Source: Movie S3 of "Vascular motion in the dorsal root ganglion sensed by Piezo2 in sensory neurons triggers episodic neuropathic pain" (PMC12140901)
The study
The authors image the lumbar dorsal root ganglion (DRG, the cluster of sensory nerve cell bodies beside the spinal cord) in living, anaesthetised mice with spared nerve injury (SNI), a neuropathic pain model in which two of three sciatic nerve branches are tied and cut. They study spontaneous activity of sensory neurons and the ganglion's blood vessels.

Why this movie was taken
It is a recording from an SNI mouse without phenylephrine, the vasoconstrictor used in other experiments. Sensory neurons express the calcium indicator GCaMP6s (green, brighter when calcium rises with firing). Blood vessels appear dark; dextran injected into the bloodstream was used to make them easier to see. Single wide-field view through a 4x objective; the spine was clamped to reduce breathing and heartbeat movement. Recordings were typically 1.25 to 1.67 images per second; no clock is visible in the frames supplied, and playback speed is not stated. Scale bar 100 µm. An asterisk, if shown, is an author's mark.

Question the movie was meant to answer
What do the neurons and the blood vessels each do during the recording, and is there any relation between them in place or time?

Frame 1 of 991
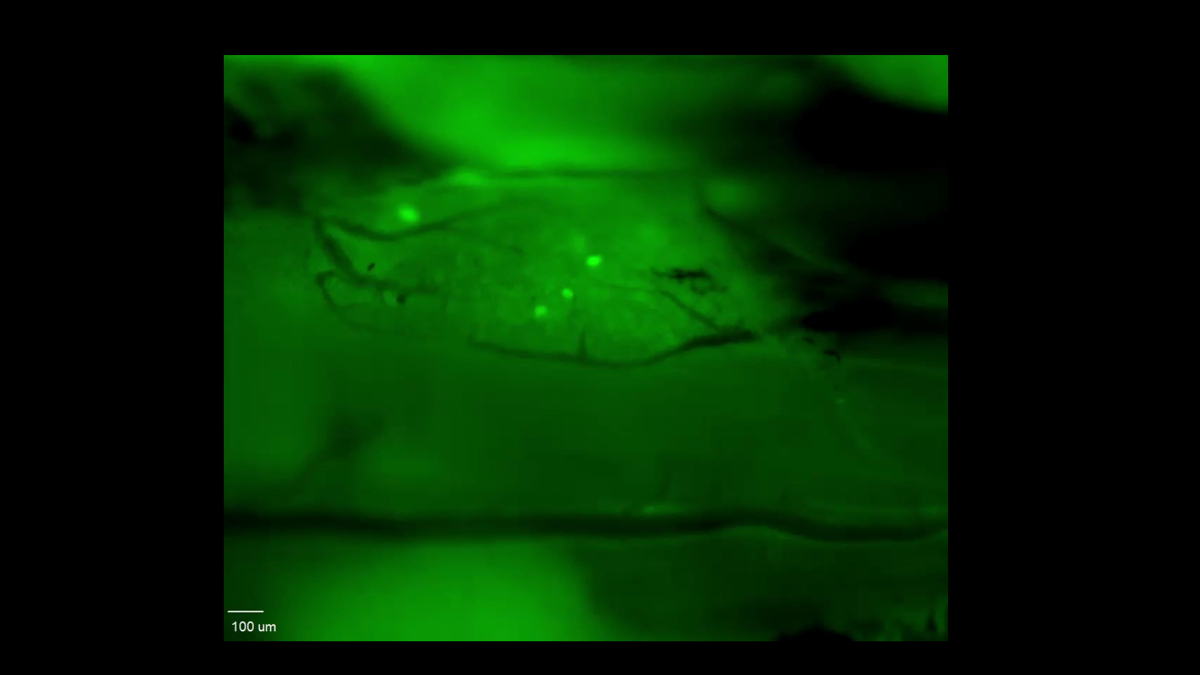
The lumbar DRG houses the cell bodies of sensory neurons, whose axons run from the periphery to the spinal cord. These somata normally fire little unless their endings are stimulated, because the spikes that carry sensation start in the periphery and pass by. After nerve injury, as other work has shown, some somata become hyperexcitable and fire on their own. Each burst opens voltage-gated calcium channels, and GCaMP6s brightens and then fades over a second or more, so it reports bursts better than single spikes. The somata lie within a dense vascular bed, where vessel diameter sets oxygen and nutrient supply and pulsing walls could tug on neighbouring cells. Without phenylephrine, the recording can test whether spontaneous firing and vessel movement coincide in place or time.

At this moment most of the ganglion's neurons rest at low calcium, forming a dim, even background, while about four somata stand out: three in the central ganglion and one near its margin. One frame cannot tell whether they are firing or simply hold high calcium or strong indicator expression. Blood-filled vessels, dark against the GCaMP signal, branch over the ganglion's ends and trace one border, and a much larger one, probably a spinal cord vein, runs alongside. They look open and continuous, but this frame gives only a baseline for their width.

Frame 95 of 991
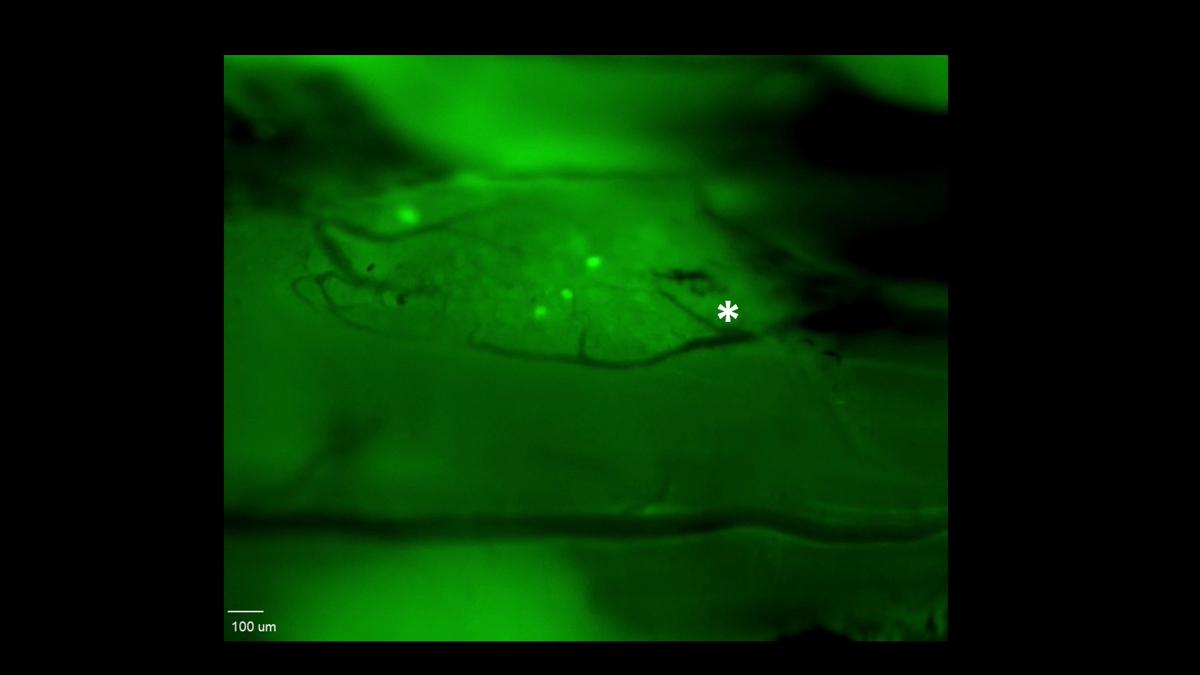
The same four somata stay bright throughout, and no neighbour joins them. Such steadiness argues against isolated bursts, in which GCaMP6s would brighten and fade. These cells more likely hold calcium high, through continuous firing or poor calcium handling after damage, or simply express more indicator; the brightest is at the top of the display range, so extra flares in it would be hidden. The other neurons remain near resting calcium, so no spontaneous cluster of firing is evident.

The blood supply is less quiet. From about frame 75 a darker column of blood moves along the border vessel, starting beneath the place where a thin branch converges on it and heading toward the ganglion's vessel-rich end, and the converging branch itself begins to darken. A travelling change cannot be a focus shift. Blood richer in red cells is probably passing, perhaps drained from capillaries between the two vessels, with little change in vessel width. A fine outer loop at the vessel-rich end also becomes visible, through filling or sharper focus. The authors' asterisk marks tissue beside the converging vessels. No neuron has yet responded.

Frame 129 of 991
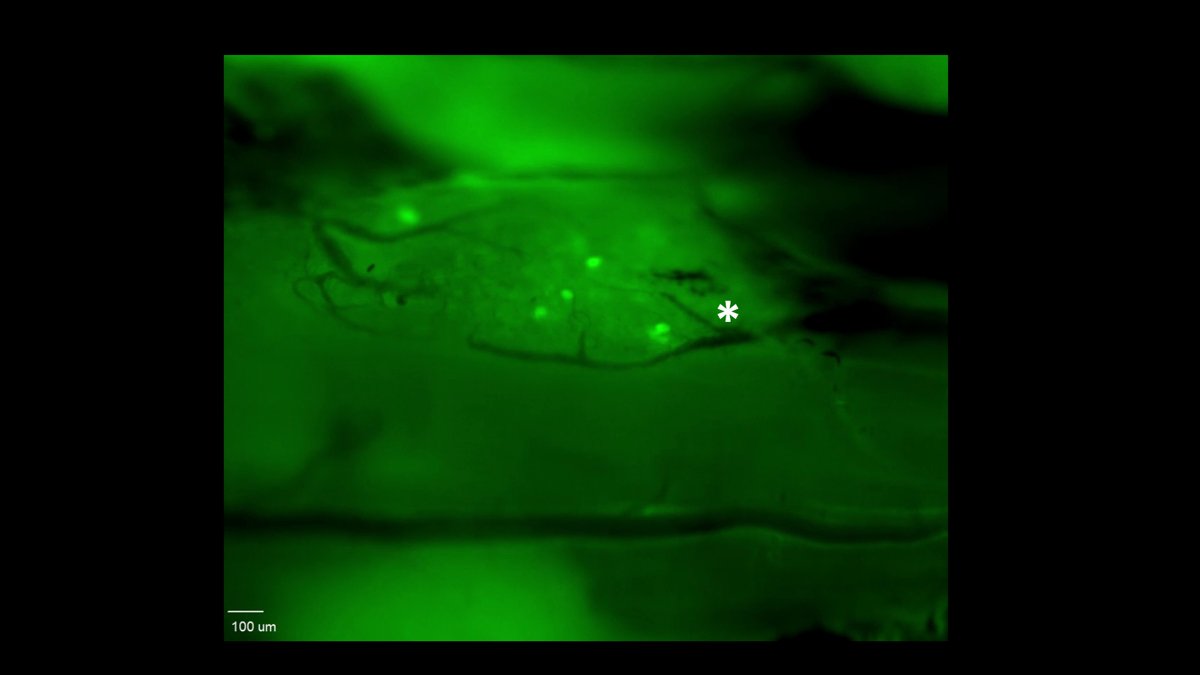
A cluster of spontaneously active neurons is now forming in the wedge where the border vessel and a thin branch converge, near the asterisk. One quiet soma brightens at about frame 105 and nears its peak by 123; a second begins at about 119 and a paler third soon after, though scattered light could add to the glow. Each acquired image is held for about three movie frames, so at the usual recording rates the second cell lags the first by only about 3 to 4 seconds. The staggered order suggests local spread, perhaps through gap junctions with satellite glia or released ATP or potassium, but a shared local stimulus reaching cells with different thresholds is also possible. The four earlier somata hold steady, so the change is local.

The onset follows a change in the nearby blood. The dark column passed beneath the wedge several seconds earlier and is now moving on toward the vessel-rich end, while the converging branch has become about a fifth darker, so more blood probably fills it. The link is therefore one of place and loosely of order, but a single coincidence cannot show that the vessels triggered the firing.

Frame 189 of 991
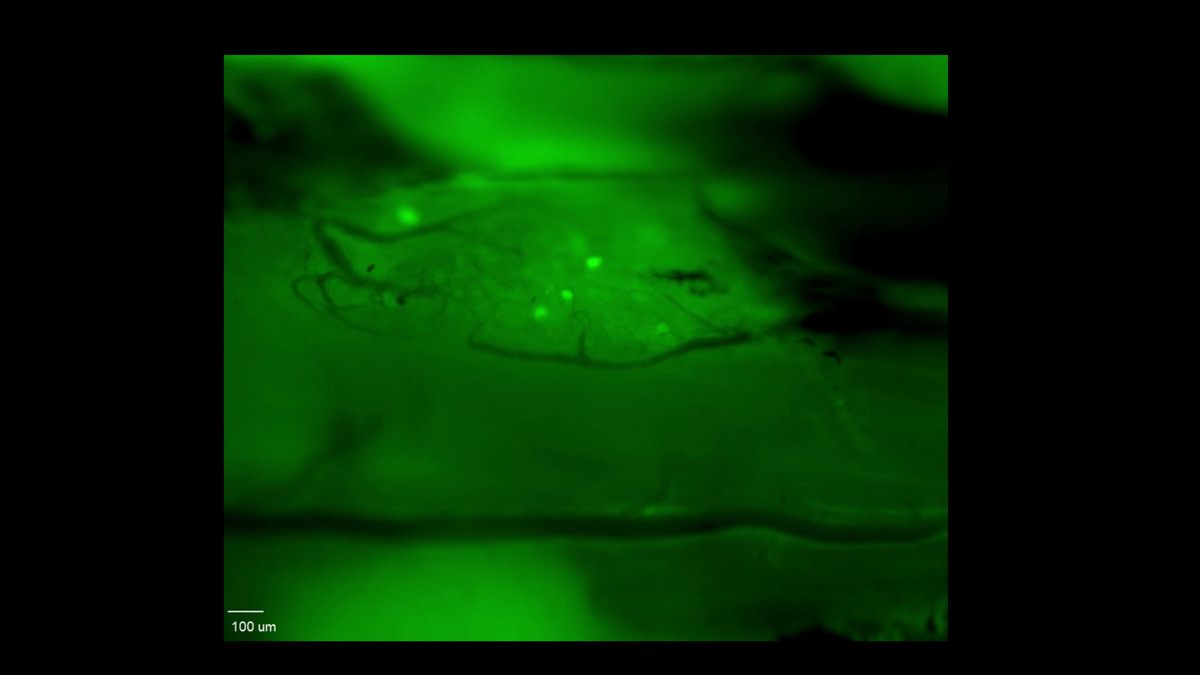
The cluster beside the asterisk reaches its peak early in this interval and then declines smoothly. The lead soma is already past its maximum, its neighbours peak near frame 137, and all fall steadily, with the neighbours at about half their rise by 161 to 167 and the lead by about 173, leaving the lead soma faintly above background. Losing half the signal takes far longer than GCaMP6s decay, so firing probably slows gradually in each cell rather than stopping together.

The vessels then change sharply. From about frame 143 the border vessel's junction end loses over a third of its darkness by 161, briefly looking almost empty, and then partly refills. The pale stretch moves along the vessel away from the junction, while the converging branch loses more than half its contrast by 189. A travelling pale column is better explained by blood poor in red cells, or interrupted inflow, than by local narrowing or focus. It begins after calcium has peaked, so it cannot have started this burst; it could follow from the activity, or be coincidental.

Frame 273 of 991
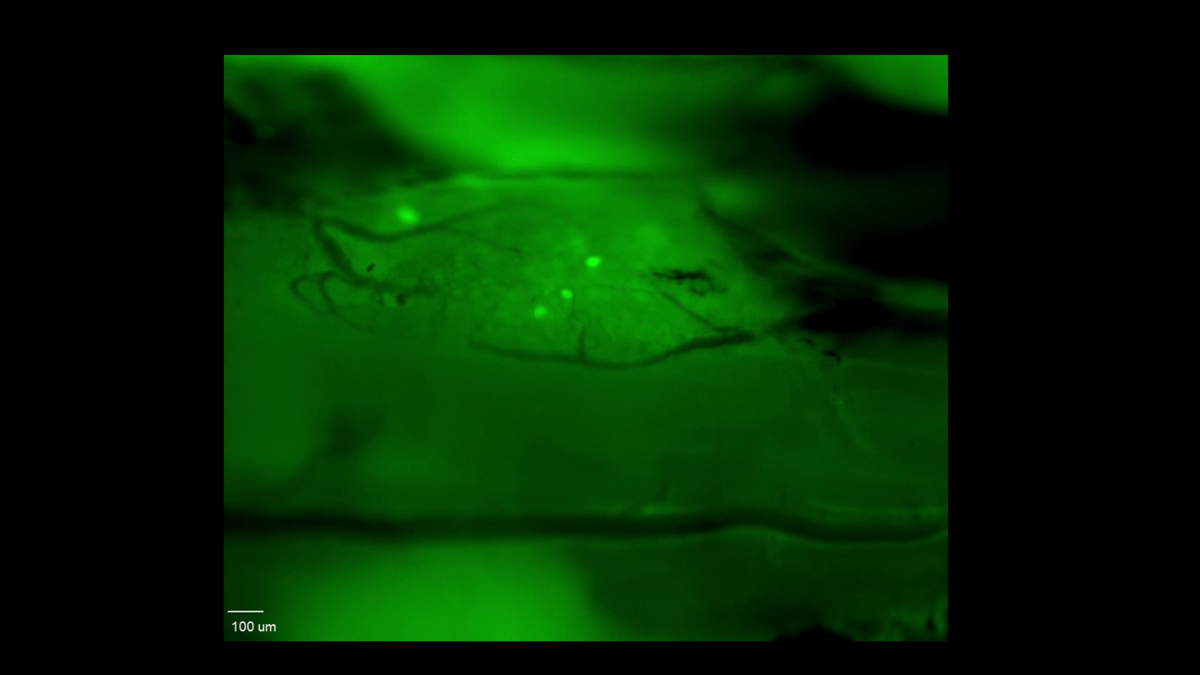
The ganglion settles back to its baseline firing pattern while blood continues to redistribute beside it. The last active soma in the wedge fades from frame 189 and merges into the background by about frame 221, so the whole burst lasted roughly 23 to 31 seconds at the usual recording rates. Its slow decline suggests firing that tapered off, and its recovery suggests the calcium-clearing machinery still works. The four steady somata are unchanged.

The converging branch stays pale until about frame 205, refills by 231, then pales modestly again around 250. The first refilling appears to advance from the ganglion's interior toward the junction, which suggests blood draining outward through this branch. Meanwhile the pale column in the border vessel keeps travelling away from the junction and reaches the vessel's far end by about frame 250. These moving fronts point to uneven blood content along the vessels more than to rhythmic tone, although upstream constriction and relaxation could produce them. Blood returns to the branch without any wedge soma firing, so refilling alone is not enough.

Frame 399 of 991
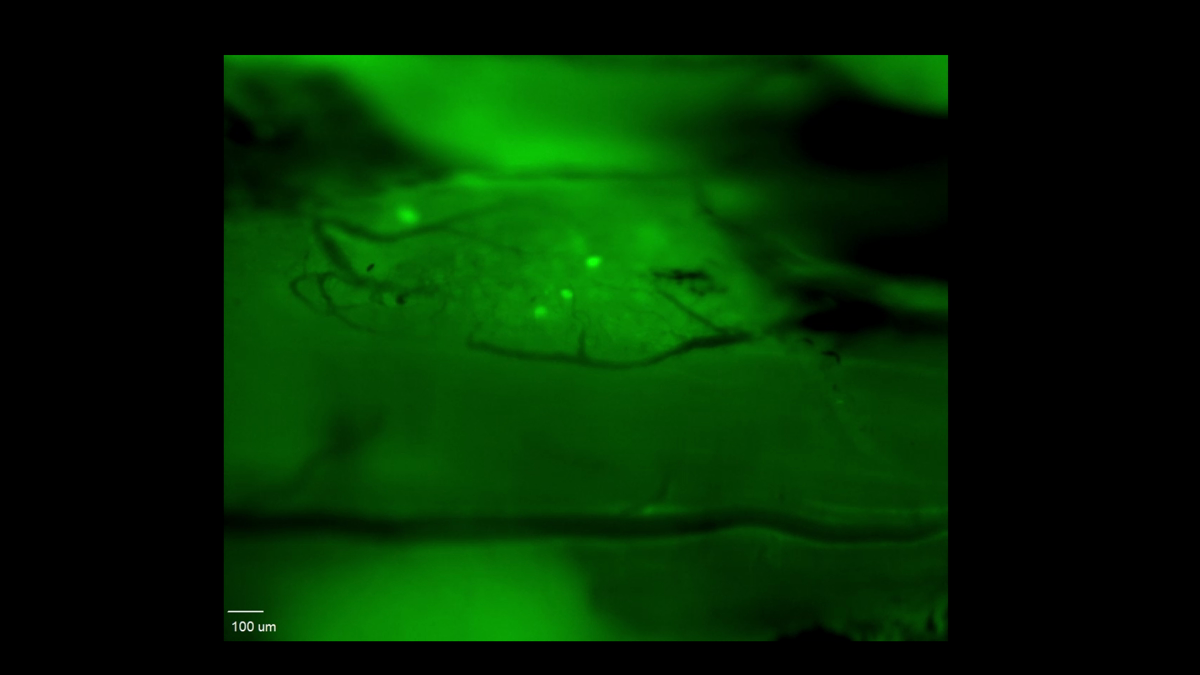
The ganglion's neurons stay in their resting pattern while the converging branch beside the wedge slowly fills. It is still rather pale around frames 294 to 315, then fuller and darker by 336 to 357, and slightly paler by the end. The darkening again seems to start at the branch's inner end and move toward the junction, and the border vessel near the junction also regains the contrast it had lost. Blood is therefore probably returning through the branch after the earlier pale episode; relaxing mural cells upstream could contribute. At the very end the border vessel's junction begins to pale again.

No soma in the wedge brightens during or after this filling, and the four steady somata do not change. The idea that vessel filling or wall movement excites nearby neurons is therefore weakened in its simplest form: a change of this size does not reliably trigger lasting firing. It might still need a faster or stronger movement, or neurons already near threshold.

The fine outer loop at the vessel-rich end is well filled through most of the interval, and the thick vessel there keeps its contrast, so supply to that end looks stable.

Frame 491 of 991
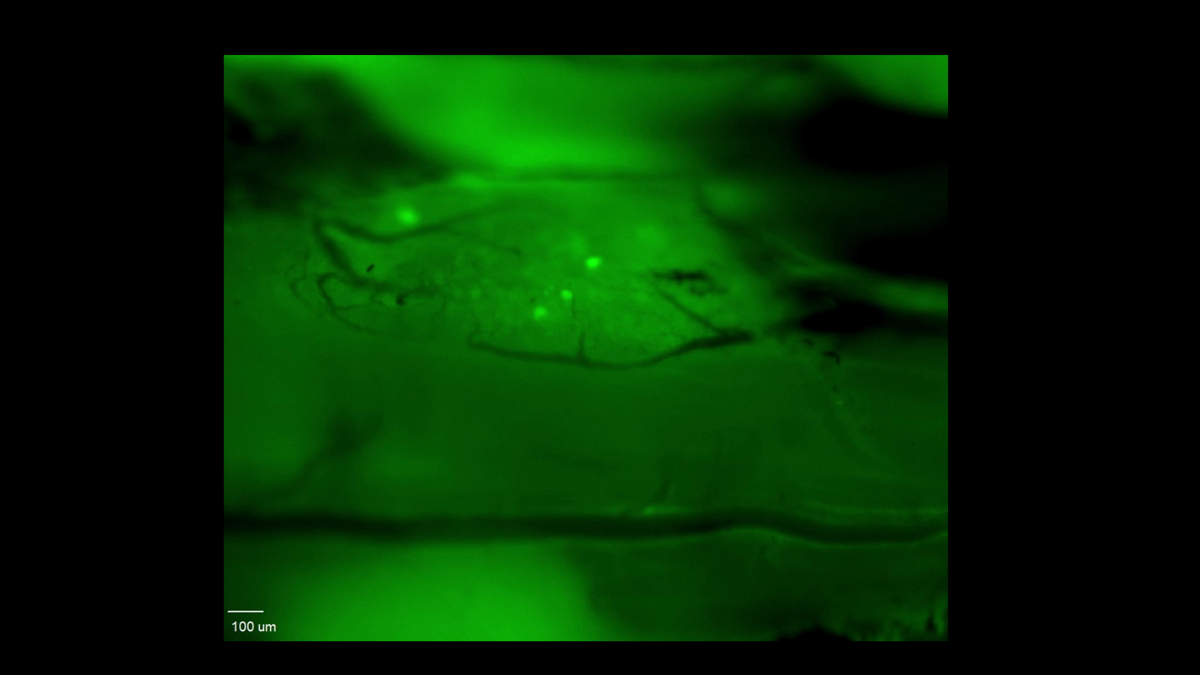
The border vessel beside the wedge undergoes a second brief loss of blood contrast. Its junction end, already paling, is palest around frame 415 and recovers by about 470 to 491, and the section further along pales slightly later, again as if a column of blood poor in red cells moved away from the junction. The converging branch meanwhile darkens modestly by 445. The last three fillings of that branch begin roughly 100 frames apart, or about 20 to 27 seconds if each image is held for three movie frames; three events cannot establish a rhythm, so irregular inflow remains possible. No wedge soma responds, so neither paling nor filling is enough to start that cluster.

One neuron does become active elsewhere. A small soma lying between the vessel tangle and the central steady somata flares by about a tenth near frame 485 and is fading by the end. It acts alone, so single-cell firing need not recruit neighbours.

The outer fine loop at the vessel-rich end loses much of its contrast, while the inner loop beside it holds. That difference favours reduced filling of one capillary over a focus change across the ganglion, without ruling the latter out. The four steady somata hold.

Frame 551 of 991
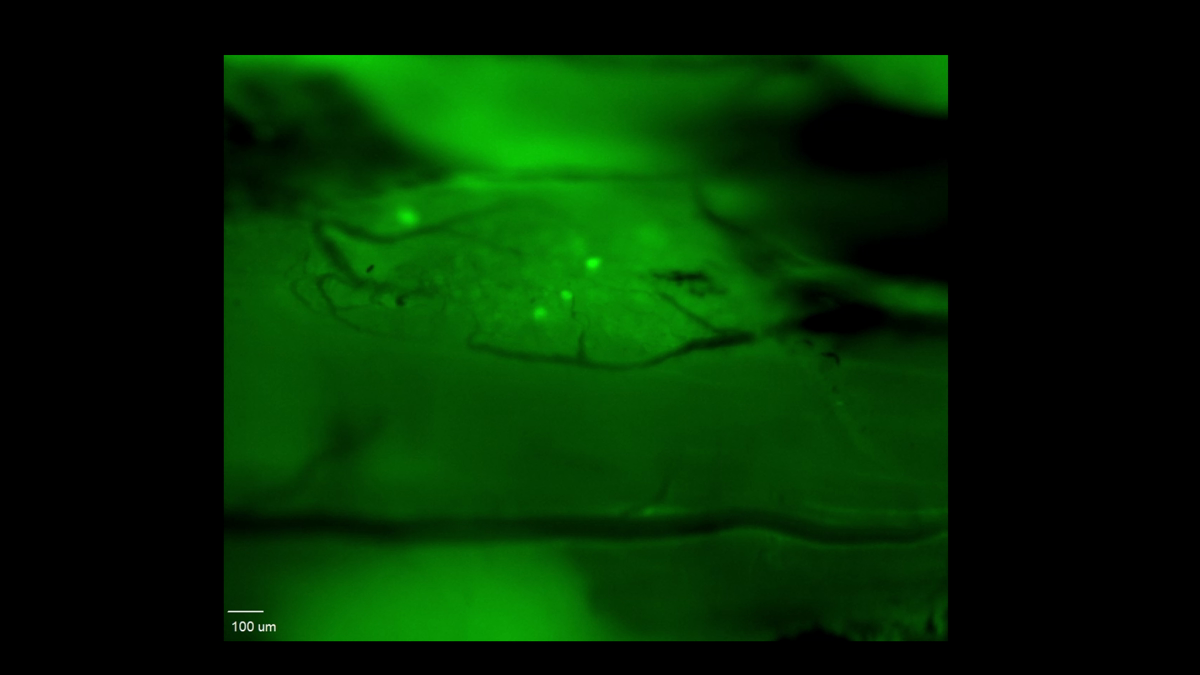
The neurons stay quiet even though the ganglion itself moves. Around frames 509 to 521 the whole ganglion shifts by about 5 µm and then largely returns, while the spinal vein beside it moves much less; breathing, a change in pressure or tissue swelling could be responsible. No cluster fires during or after this shift, so tissue displacement of this size is not sufficient on its own. The small soma that flared near frame 485 falls back to a faint level, and the four steady somata keep their high calcium.

The converging branch and border vessel keep nearly steady contrast and remain joined. If the branch's fillings recurred about every 100 frames, a distinct pale phase should have come before any new one now, yet none stands out, so a regular rhythm is unlikely.

The outer fine loop almost disappears near frame 521 and is only faint afterward. Because this loss coincides with the shift, focus may contribute, but the inner loop next to it remains distinct, so poor filling of that capillary is also plausible. The first cluster has now been silent for much longer than it fired, perhaps because it needs an uncommon trigger or a slow recovery of excitability.

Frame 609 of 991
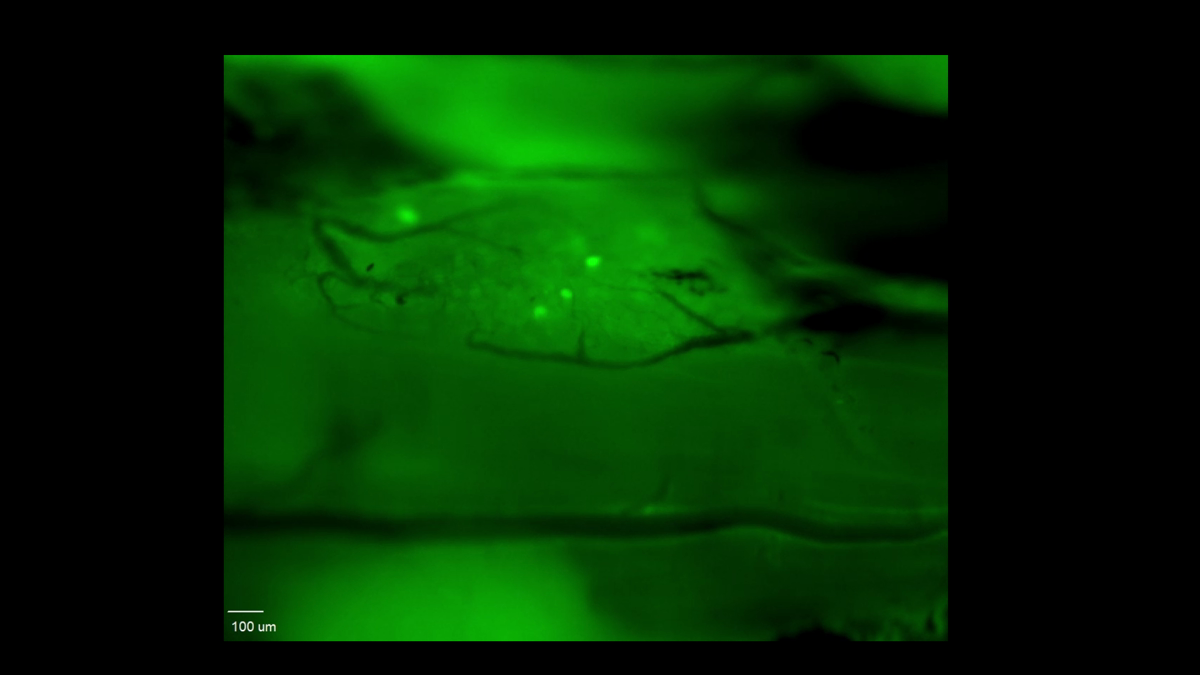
The neurons stay in their resting state while the converging branch fills to its darkest level so far. The increase starts at the branch's inner end and reaches the junction by about frame 590, again suggesting that blood advances from the ganglion's interior toward the border vessel. The border vessel and spinal vein change little, so the change belongs to this branch or to the capillaries feeding it.

No soma in the wedge beside it brightens, and the four steady somata keep their high calcium. Strong local filling, arriving slowly, therefore passes without firing. The first cluster has now been silent for several times the length of its burst; if these cells had a regular built-in pacemaker, another burst might be expected, so an occasional outside trigger seems somewhat more likely, though a very slow intrinsic cycle remains possible.

At the vessel-rich end the outer fine loop vanishes by about frame 590, while the inner loop beside it keeps its contrast. Red cells have probably stopped entering this capillary, although a small local tilt could also hide it. Supply is evidently uneven from one small vessel to the next.

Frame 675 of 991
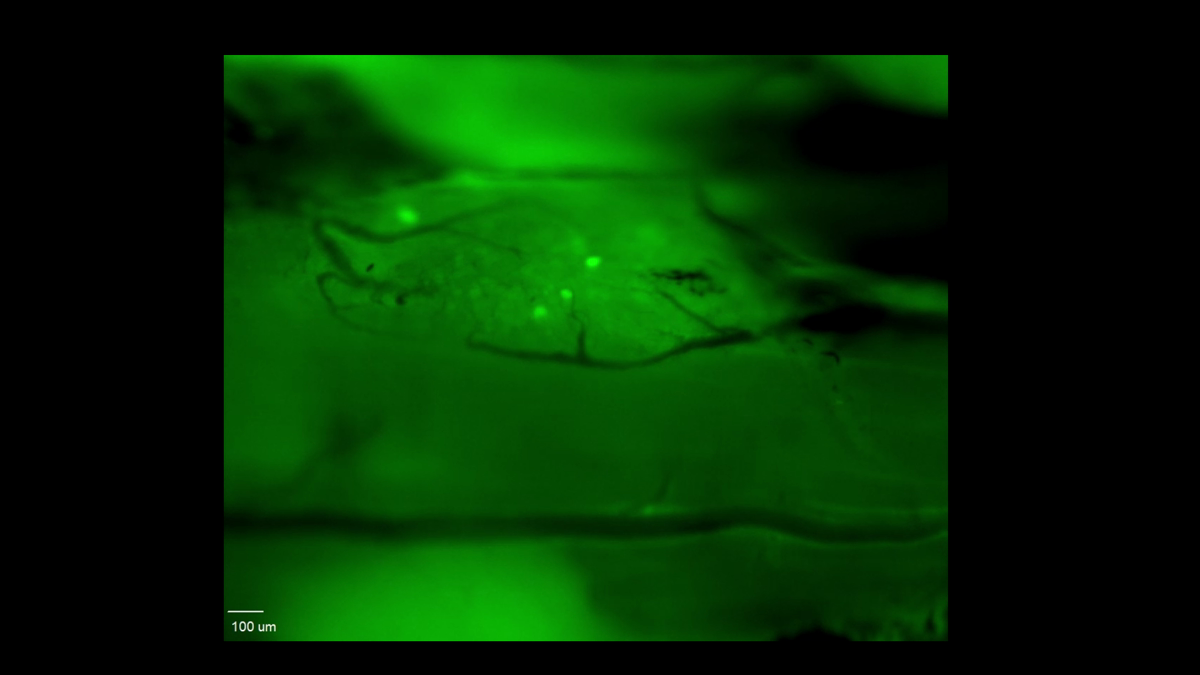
Blood is briefly rerouted through the wedge and along the border vessel while most neurons rest. Around frames 631 to 661 the converging branch pales by over a third and fine capillaries within the wedge become visible. From about frame 635 a dark column then leaves the wedge and travels along the border vessel toward the vessel-rich end, at roughly 25 to 35 µm per second at the usual recording rates. When it reaches the border vessel's side branch, that branch becomes far darker, peaking near 655 to 661, with its fine extension toward the central somata distinct, and it is already fading at the end as the converging branch refills. Movement along the vessel excludes focus as the main cause; a pulse of blood rich in red cells, or a temporary change in which capillaries are open, fits better. The spinal vein keeps its calibre, so the change is local.

No wedge soma brightens, even with capillaries filling directly around the cells that fired earlier, and the central somata near the side branch stay steady. A small soma beyond them, toward the vessel tangle, shows only a faint flare near 627. Local blood movement is therefore not sufficient to start a cluster.

